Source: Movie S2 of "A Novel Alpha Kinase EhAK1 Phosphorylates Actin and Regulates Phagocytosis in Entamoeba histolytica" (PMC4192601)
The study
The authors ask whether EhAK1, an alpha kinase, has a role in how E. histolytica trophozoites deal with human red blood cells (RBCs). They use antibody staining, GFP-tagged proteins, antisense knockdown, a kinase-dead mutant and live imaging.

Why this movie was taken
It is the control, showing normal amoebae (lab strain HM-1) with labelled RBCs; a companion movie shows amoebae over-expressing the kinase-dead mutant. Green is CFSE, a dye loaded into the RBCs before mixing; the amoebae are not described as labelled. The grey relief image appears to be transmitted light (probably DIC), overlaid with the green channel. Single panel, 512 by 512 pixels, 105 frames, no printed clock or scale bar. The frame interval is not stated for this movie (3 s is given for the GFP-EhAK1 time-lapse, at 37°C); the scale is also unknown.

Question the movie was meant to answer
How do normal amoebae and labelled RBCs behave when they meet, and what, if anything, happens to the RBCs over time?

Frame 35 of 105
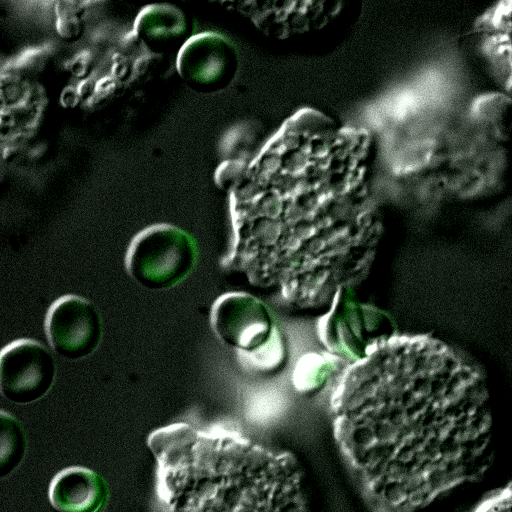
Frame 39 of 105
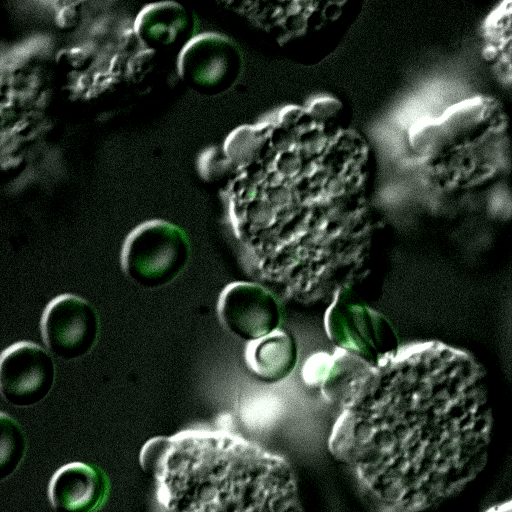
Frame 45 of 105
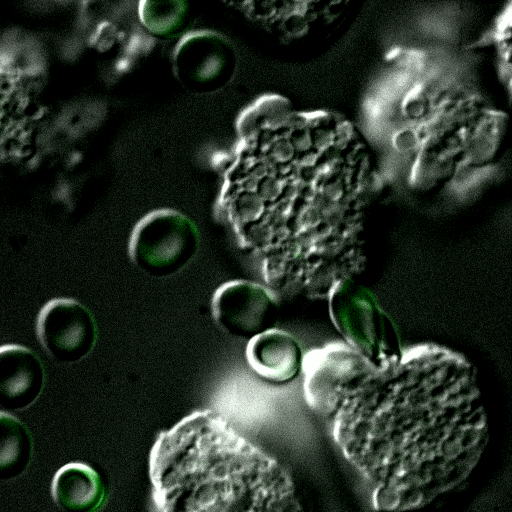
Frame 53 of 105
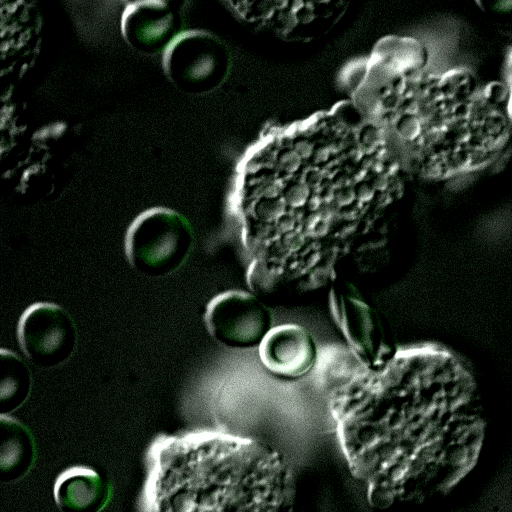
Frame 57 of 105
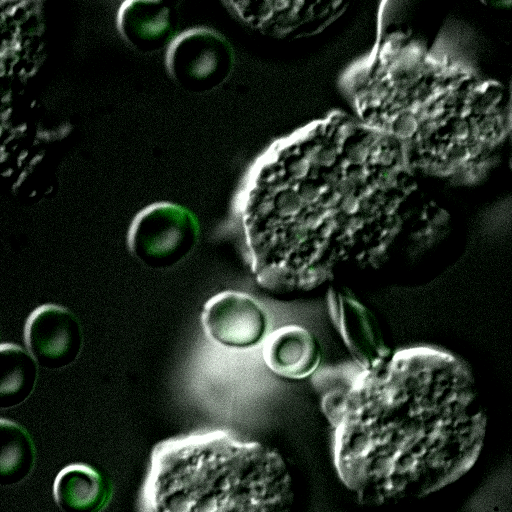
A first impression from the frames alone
Strong stretching occurs mainly where two amoebae share a red cell. Frames: the three most stretched objects all lie between two amoebae: the pleated spindle (frames 32 to 62), the teardrop tapering into the junction of the central amoebae (76 to 83) and the rod between the upper and topmost amoebae (about 84 to 99). Red cells reached by one amoeba's bleb stay round or only tilt, as at the bottommost amoeba (about frames 67 to 72) and the upper amoeba (87 to 105). Established knowledge: a soft membrane stretches only if it is held at two points. Inference: competing amoebae may supply opposing anchors that stretch, and perhaps tear, prey that one amoeba would simply push along. Prey sharing could then change whether a red cell is swallowed whole or in pieces. This is three cases in one field, and crowding could produce the association.

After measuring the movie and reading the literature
Red cell drawn out between two amoebae
Of three red blood cells said to be stretched between two amoebae, only one was seen gripped at both ends and longer than normal, one was lengthened but visibly held at a single point, and one was just a normal diameter long, so whether sharing prey stretches it cannot be told.

What is missing comes first. Whether a second amoeba causes stretching needs z-stacks, wild-type red cells (RBCs) held by one amoeba, and many fields. None was available, so the cause is untested and the claim covers three objects in one field.

Free RBCs in the control movie have a long axis mostly of 60-68 pixels (range 57-74). Two of the three named objects exceed this; one of the three does so with contacts seen at both ends.

The spindle is that one: 99-104 pixels at frames 42-58, from a thin neck on the upper amoeba to a pinched foot on the lower. It began as two neighbouring RBCs that overlapped at frames 31-36, so part of its pleating is overlap and 'one shared cell' is inference.

The teardrop reaches 91 pixels, about 1.5 times that cell's own earlier 57-61, then shortens to 63 as it is drawn toward one point. It also lies against a third amoeba's process, and first appears at an abrupt refocus, so its anchors are uncertain.

The rod is 55-69 pixels, one RBC diameter; free edge-on RBCs measure 54 and 69. It bridges two amoebae without shown stretch.

RBCs with one visible holder also deform. In the kinase-dead mutant movie one forms a neck and goes from 61 to 83 pixels and back to 64; another becomes a dumbbell but measured only 51. So 0 of 2 measured single-holder RBCs reached 1.3x. This goes against my preferred reading and in the direction the first reader proposed, but the mutant's uptake defect is a confound and the numbers are tiny.

I favour, at about 60%, the ordinary account: cups and attachment deform soft RBCs in general, and crowding suspended a pair between two amoebae. An added effect of the second amoeba is about 25%. Tearing cannot be judged: a bead remains after frame 63, but the large green ball in the lower amoeba lies where a separate RBC had been taken in.

The paper cites the movie only as a control for uptake. Its Figure S6A shows a fixed spindle-shaped RBC between two antisense amoebae, marked only as attached. Figures 3, 6 and S6 were opened; others were not. The nearest opened paper describes narrow-tunnel ingestion of nucleated cells by this parasite. What remains new is a single unexplained example.

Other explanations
(a) A second amoeba adds stretch (the reader's idea). For: 2 of 3 shared objects at about 1.5x against 0 of 2 measured single-holder RBCs at 1.3x or more. Against: the teardrop has one visible anchor, the rod is unstretched, the spindle probably holds two RBCs, genotypes differ. About 25% as a general effect; about 60% that both amoebae pulled on the spindle itself.
(b) Spindle length comes from two overlapping RBCs in series. For: two cells merge into it. Against: the left outline alone nearly spans the gap. About 30%.
(c) Rod is an edge-on disc. For: length and look-alikes in S3. Against: its upper end tapers and seems to join the next RBC or amoeba at f98-102. About 85%.
(d) Teardrop is produced by the focal change. For: one-frame onset. Against: its tail shortens steadily while focus is stable by eye at f77-82. About 20%.
(e) Shared prey was torn. For: a bead left at f63-65, and green later in both amoebae. Against: the large ball in the lower amoeba lies where a separate out-of-focus RBC was taken in around f33-45, and green specks existed earlier. Cannot tell; about 15%.

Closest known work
Nearest opened: PMC5524646 (passages): E. histolytica ingests pieces of live CHO cells through long narrow tunnels. Same: prey drawn into a narrow neck. Differs: nucleated prey, no two-amoeba comparison in the passages read. What is left as new is one RBC or RBC pair extended between two amoebae, without a shown mechanism.
PMC4192601 (source, passages and Methods): same movie and a fixed look-alike (S6A), neither discussed.
PMC12716991 (opened, passages): target cortical tension sets trogocytosis versus phagocytosis in macrophages. Same: target mechanics decide whole versus piece. Differs: intrinsic tension, no second phagocyte in the passages read.
PMC4066688 (opened by keyword only, no match): erythrophagocytosis by E. histolytica and E. dispar by video.
PMC8616307 (not opened; search listing): trogocytosis review.
Searches for shared targets found nothing on point; they cover titles and abstracts only.

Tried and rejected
Threshold segmentation of free RBCs gave unreliable sizes from halos; replaced by ray-edge ellipse fits, which still include outliers of 74 px (S2) and 77 px (S3). Whole-frame difference and sharpness traces show no repeated frames in S2, but sharpness missed the obvious f75-76 refocus, so it says nothing about focus. S3 has field jumps (around f30-36 and at the end), so only continuous stretches were compared. The lower-right edge RBC in S2 looks like a tilted cell at the border and was not scored. My first draft called the teardrop a failed case and used S2 f3-6 as a single-holder control; measured against its own earlier diameter the teardrop is longer, and the f3-6 cell lies between two amoebae, so both statements were withdrawn.

